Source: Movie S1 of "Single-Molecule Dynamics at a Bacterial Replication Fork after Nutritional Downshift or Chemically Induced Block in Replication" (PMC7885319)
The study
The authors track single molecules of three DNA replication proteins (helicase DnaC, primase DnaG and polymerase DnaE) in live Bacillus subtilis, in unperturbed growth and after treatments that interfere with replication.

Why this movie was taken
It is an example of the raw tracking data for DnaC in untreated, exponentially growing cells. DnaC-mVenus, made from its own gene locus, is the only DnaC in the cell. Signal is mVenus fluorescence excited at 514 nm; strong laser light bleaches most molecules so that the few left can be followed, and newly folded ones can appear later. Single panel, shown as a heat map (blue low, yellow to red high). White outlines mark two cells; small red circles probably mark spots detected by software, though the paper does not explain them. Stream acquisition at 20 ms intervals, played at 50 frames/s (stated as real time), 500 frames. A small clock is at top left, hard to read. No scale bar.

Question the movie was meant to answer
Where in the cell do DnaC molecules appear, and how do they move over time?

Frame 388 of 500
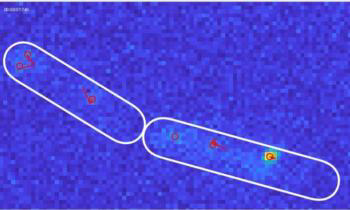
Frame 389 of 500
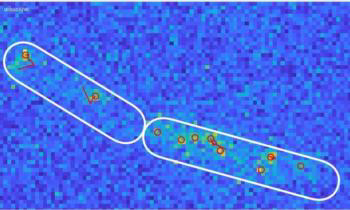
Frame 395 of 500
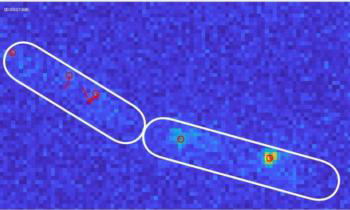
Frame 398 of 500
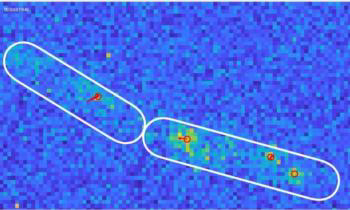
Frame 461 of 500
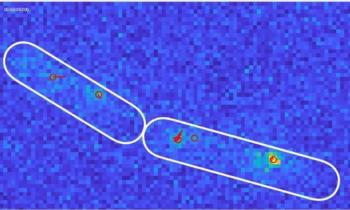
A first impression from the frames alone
Fixed-position far focus shows repeated short bursts late in the movie, after a long dim spell. The focus is faint at about 8.1-9.0 s, yet it dominates both cells at frames 388, 395, 484, 496 and 499-500. Some bursts collapse within one 20 ms exposure (388-389, 484-485, 496-497) while a weaker focus stays in place. Irreversible bleaching alone predicts descending steps, not a return to starting brightness. Inference: several mVenus in one helicase ring leave dark states together, labelled DnaC joins and leaves a persistent complex, or the replisome moves in and out of focus.

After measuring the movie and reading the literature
Helicase spot flickers in place throughout the movie
One fixed spot of fluorescent DNA helicase in one living bacterium fades almost to the level of its surroundings and then brightens again in the same place for 20 to 140 ms at a time; this is real, not a display effect, but the cause was not tested and ordinary flicker of the tag, with some protein exchange, is enough to explain it.

The cause was not tested: fixed cells, raw camera counts and a stable mVenus control are what would decide it, and none is available here. What follows separates what is seen from what is inferred.

The right-hand cell carries two lasting spots of DnaC, the replicative helicase. The far spot is the subject. Because every frame is rescaled in colour, I measured it with three rulers, one of them independent of display gain. All show the same thing. The spot starts near 337 units, sinks to about 75 in frames 405-440 (a spot-free patch gives 36), and brightens again in 6 or 7 short late episodes, 10 to 14 of 120 frames. Only one to two of them reach the starting level. The bursts lie within about 20 nm of the dimmer spot. The fall at 388-389 is large; that at 484-485 is moderate and exaggerated by the display. Flicker is not confined to late frames: it is strongest at 107-130. The other lasting spot does not do this (0 or 1 of 120 frames), so the count is 1 of 2 foci. The only other movie shows a different protein.

Irreversible bleaching alone is excluded because brightness rises. Whole-field focus drift or laser flicker is unlikely, since the other spot and the cytoplasm do not brighten together with it. Motion of this one spot along the light axis, or a tilt, is not excluded: the two spots fluctuate oppositely and width measurements disagree.

I infer that a few surviving mVenus tags switch off and on, with some exchange of DnaC. A few independent emitters reproduce the late spread and falls, so a concerted event is not required. Lost light does not turn up beside the spot, though a release model says it should. Several results go against this reading. Real mobile spots also failed the light test. The near spot, with the same tag and laser, flickers half as much. The largest late rises are too big for small emitters. Fixed YPet in E. coli recovered little by blinking.

An apparent two-level state at 107-130 did not survive a look-elsewhere test, and I withdraw it.

The paper infers subunit exchange in seconds from dwell times. None of its figures I opened plots brightness over time. The nearest known result is eYFP blinking in vitro. This is one more, mostly ordinary, case.

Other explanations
1. DnaC exchange as main cause: about 22%. For: slow component, paper's dwell times, different behaviour of the two foci. Against: about 3 bright subunits would have to leave within 20 ms at 388-389, with no gain nearby.

2. Axial or local motion of this one focus: about 13%, not excluded. For: free-fit width narrower in bursts (5.0 against 6.2 px), late dim stack wider (6.86±0.6 against 5.3±0.1); far and near fluctuate oppositely (r = -0.38 late even gain-free; near focus 93 in bursts against 129), which a tilt could give. Against: adjacent-frame stack is not wider (4.93); total light near the site falls.

3. Whole-field defocus or laser flicker: about 2%. The near focus and cytoplasm do not brighten with the far one.

4. Concerted switching within a ring: about 5%. The apparent two levels at frames 107-130 (gap in 24 values) fail a look-elsewhere test: chance of such a gap somewhere in 230 frames is 0.43-0.56, and the gap is not special in the gain-free trace (0.40 SD against 0.85). Remaining hint: one large gain-free fall, p = 0.003-0.12 by unit.

5. Bright contaminant or aggregate at the site: about 6%, untested.

6. Display scaling or compression as sole cause: about 2% (three rulers agree).

7. Irreversible bleaching alone: excluded by the rises at a fixed place; freshly matured mVenus could add single units but not repeated falls and returns in tens of ms.

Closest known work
Nearest: PMC4571581 (opened, passages): single eYFP blinks on milliseconds and enters reversible or irreversible dark states, typically within 5 s. Same kind of reversible flicker; differs in tag (eYFP), in vitro, single copies. Left as new: only that a multi-copy DnaC-mVenus focus in a live B. subtilis cell shows it, at 1 of 2 foci.

PMC7885319 (source, opened): same movie; exchange inferred from dwell times, no intensity over time.

PMC5403216 (opened, passages): E. coli, polymerase exchanges in seconds, DnaB stable; fixed YPet control shows little blinking recovery, which speaks against my reading for slow recovery.

PMC8266626 (opened, passages): in vitro E. coli DnaB stable about 30 min; also recurrent changes in fork DnaB signal, often more than one helicase.

Search results only, not opened: PMC6614839, PMC5419744, PMC6946710.

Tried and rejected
Two-level (telegraph) state at frames 107-130: rejected after a look-elsewhere test and the gain-free ruler. Near-site aperture in a check was misplaced at (180,157); corrected to (178,137) from a check. Light conservation around falls: mobile-spot control failed; a simulated release gives the expected size but not a real control. Width as a focus test: contradictory. Bright frames compress the SD ruler (offset/SD ratio falls to 1.5-1.9 at 107-129), so brightness there is uncertain. Repeated frames: none. No direct precedent for collective blinking of oligomeric fluorescent proteins in titles or abstracts.

